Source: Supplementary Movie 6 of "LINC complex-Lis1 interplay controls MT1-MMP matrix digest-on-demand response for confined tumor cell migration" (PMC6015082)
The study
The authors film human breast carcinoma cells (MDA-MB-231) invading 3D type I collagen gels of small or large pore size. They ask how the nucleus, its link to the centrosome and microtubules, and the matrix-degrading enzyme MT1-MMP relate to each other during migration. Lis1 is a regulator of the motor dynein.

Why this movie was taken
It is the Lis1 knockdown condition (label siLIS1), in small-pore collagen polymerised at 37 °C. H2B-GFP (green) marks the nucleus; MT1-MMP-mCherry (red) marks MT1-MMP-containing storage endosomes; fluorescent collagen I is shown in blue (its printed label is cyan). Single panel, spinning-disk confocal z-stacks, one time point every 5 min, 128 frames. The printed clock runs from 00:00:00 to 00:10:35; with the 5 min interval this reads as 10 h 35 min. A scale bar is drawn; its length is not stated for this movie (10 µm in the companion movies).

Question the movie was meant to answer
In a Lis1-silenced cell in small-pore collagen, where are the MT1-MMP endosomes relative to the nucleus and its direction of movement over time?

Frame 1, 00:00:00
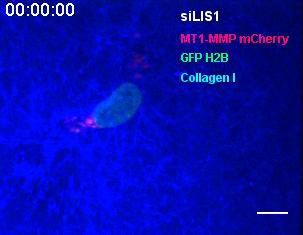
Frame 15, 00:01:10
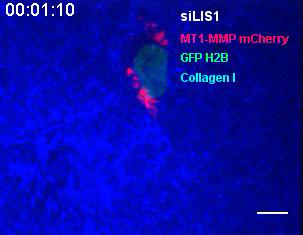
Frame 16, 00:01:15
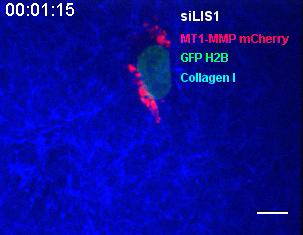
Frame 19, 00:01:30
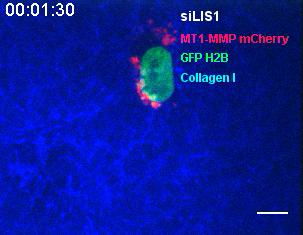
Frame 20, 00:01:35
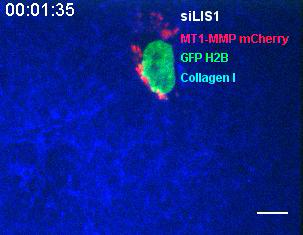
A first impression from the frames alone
Endosomes may re-polarise slowly rather than not at all, with reversal outrunning them. Frames: at the start most signal sits at the rear pole and the group ahead is faint. About a quarter is ahead at 01:10-01:35, and about half lies on that same side by 06:15, after the turn. Once the old rear leads, its share rises from about a quarter to over a third by 08:50, mainly from the flank and shoulder. Inference: both drifts run toward the front of the time, so residual dynein or kinesin transport could polarise the stores over hours and the cell reverses before it finishes. This differs from a fixed split. Focus changes and part of the group leaving the field between about 02:00 and 05:00 weaken the measured shift.

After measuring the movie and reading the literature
Enzyme stores follow one turn, not the next
In one Lis1-depleted cancer cell the enzyme-carrying vesicles shifted toward the front in one of two runs; after the cell reversed they shifted further toward its rear and drifted forward only when it stalled, while one control cell switched sides over about three hours.

The tests this question needs most cannot be run: more Lis1-silenced cells, full z-stacks, and a centrosome marker. What follows is one cell with two runs, beside one control turn.

MT1-MMP endosomes normally sit ahead of the nucleus of a tumour cell in dense collagen. The reader proposed that in this cell they still move to the front, but slowly, and that reversal comes before they finish.

I measured the share of red signal along the nuclear axis. The claim holds in one of two runs. As the nucleus moved up, its front-half share rose from 0.22 to 0.65 in about two hours and then levelled off. Threshold and area versions agree, and field exit biases against the rise.

After the turn at about frame 57 it fails. The high upper share at 06:15 is at the rear, and part of it is signal re-entering the field. The new front pole fell from 0.27 to 0.11 while the rear half rose to 0.84 by three hours. At 08:50 the front pole was only back at 0.27; it passed a third while the nucleus was backing up. Endpoints hid a V-shaped course.

In Movie 1 one control cell reversed at about 05:20. Its endosomes crossed half-way after about two hours and reached the new front after about three, with clipping at the field edge. A lag of hours is thus not special to Lis1 loss. In Movie 3, a lamin-overexpressing cell in loose gel, the shift began before the turn, so lag is not universal either.

My preferred account (about 45%) is two lasting stores that exchange signal in episodes, without dependable bias to the front. Evidence against it: the first run looks normal, and velocity against share change, -0.03 overall, is -0.52, -0.36 and -0.48 in sub-windows, a rearward tendency during fast movement. Flank signal lagged the nucleus in two stretches but outran it in four, so passive lag stays open. Cause is untested; the source's misplaced centrosome after Lis1 loss makes poor coupling plausible only.

The paper's pooled rose plot shows front and rear lobes, and its angles are not sorted by time since a turn. Supplementary Fig. 5d was read about but not viewed. The nearest opened paper describes a Nucleus-Golgi axis that reorients over about three hours. What remains new is small: one time course through one reversal.

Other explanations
1. Slow re-polarisation outrun by reversal (the reader's idea), about 15%. For: the first run (1 of 2); the late lower-pole gain. Against: rearward drift for 3 h after the second turn; late gain during stall and retreat; the first run is not slower than the 1 control turn.
2. Ordinary inertia with an incomplete second switch, independent of Lis1, about 20%. For: in the control, turning at about frame 65 (05:20), old-front share is 0.86 after 1 h, crosses half at about frame 88 and is about 0.1 by frames 105-111; the siLIS1 first run crosses half by about frame 24. Against: the second siLIS1 switch is not achieved in the 4 h to frame 109, and first moves the wrong way.
3. Focus, projection, field exit and display gain, about 10%. For: display gain varies widely; frames 57-64 are partly re-entry; depth loss of one store cannot be excluded. Against: first-run rise and frames 66-116 survive threshold and area measures.
4. Passive lag, the nucleus moving faster than its vesicles, about 10%. For: flank signal travelled less than the nucleus in frames 57-66 (38 against 47 px) and 80-96 (31 against 37 px), as the rear share rose. Against: it travelled further than the nucleus in frames 15-22 (15 against 10), 22-30 (7 against 1), 66-80 (32 against 26) and 112-122 (21 against 13). The estimate may be influenced by nuclear outline, so this is unresolved.

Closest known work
Nearest opened: PMC8963884. In RPE1 cells trafficking follows protrusion by about 20 min and the Nucleus-Golgi axis reorients over about 3 h, described as a compass with inertia. Same: internal polarity lags direction by hours. Differs: Golgi and secretion, not 3D collagen, no Lis1 loss, no MT1-MMP.
PMC6015082 (source, opened): impaired front polarity with Lis1 loss, pooled over time. Left as new: only the time course in one siLIS1 cell through one reversal, beside one control turn.
PMC9355896 (abstract only): KIF3A/KIF13A carry MT1-MMP vesicles; no turn kinetics.
PMC9179490 (abstract only): centrosome position in migrating Dictyostelium; different cell and readout.

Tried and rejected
Collagen drift: 4 px or less, rejected. Gain and saturation: relative-threshold and area shares agree. Nucleus outpacing vesicles: mixed, 2 stretches for and 4 against, left open.
Control Movie 1: pole share on the leading side was already falling before the turn (about 0.96 at frame 20, 0.53 at 65), at least partly because the store is clipped by the field edge and scale bar; its lag is approximate.
Movie 3: share on the old side was 0.81 (frame 46), 0.59 (51), 0.41 (56) and 0.09 (66), with the turn at about 53, so the shift began before the turn. This goes against a universal lag; tracking there is weak and the gel is 20 °C.
Movies 2, 4 and 5 viewed, not scored: nucleus leaves focus or field, mainly rear stores in one run, overlapping neighbours.

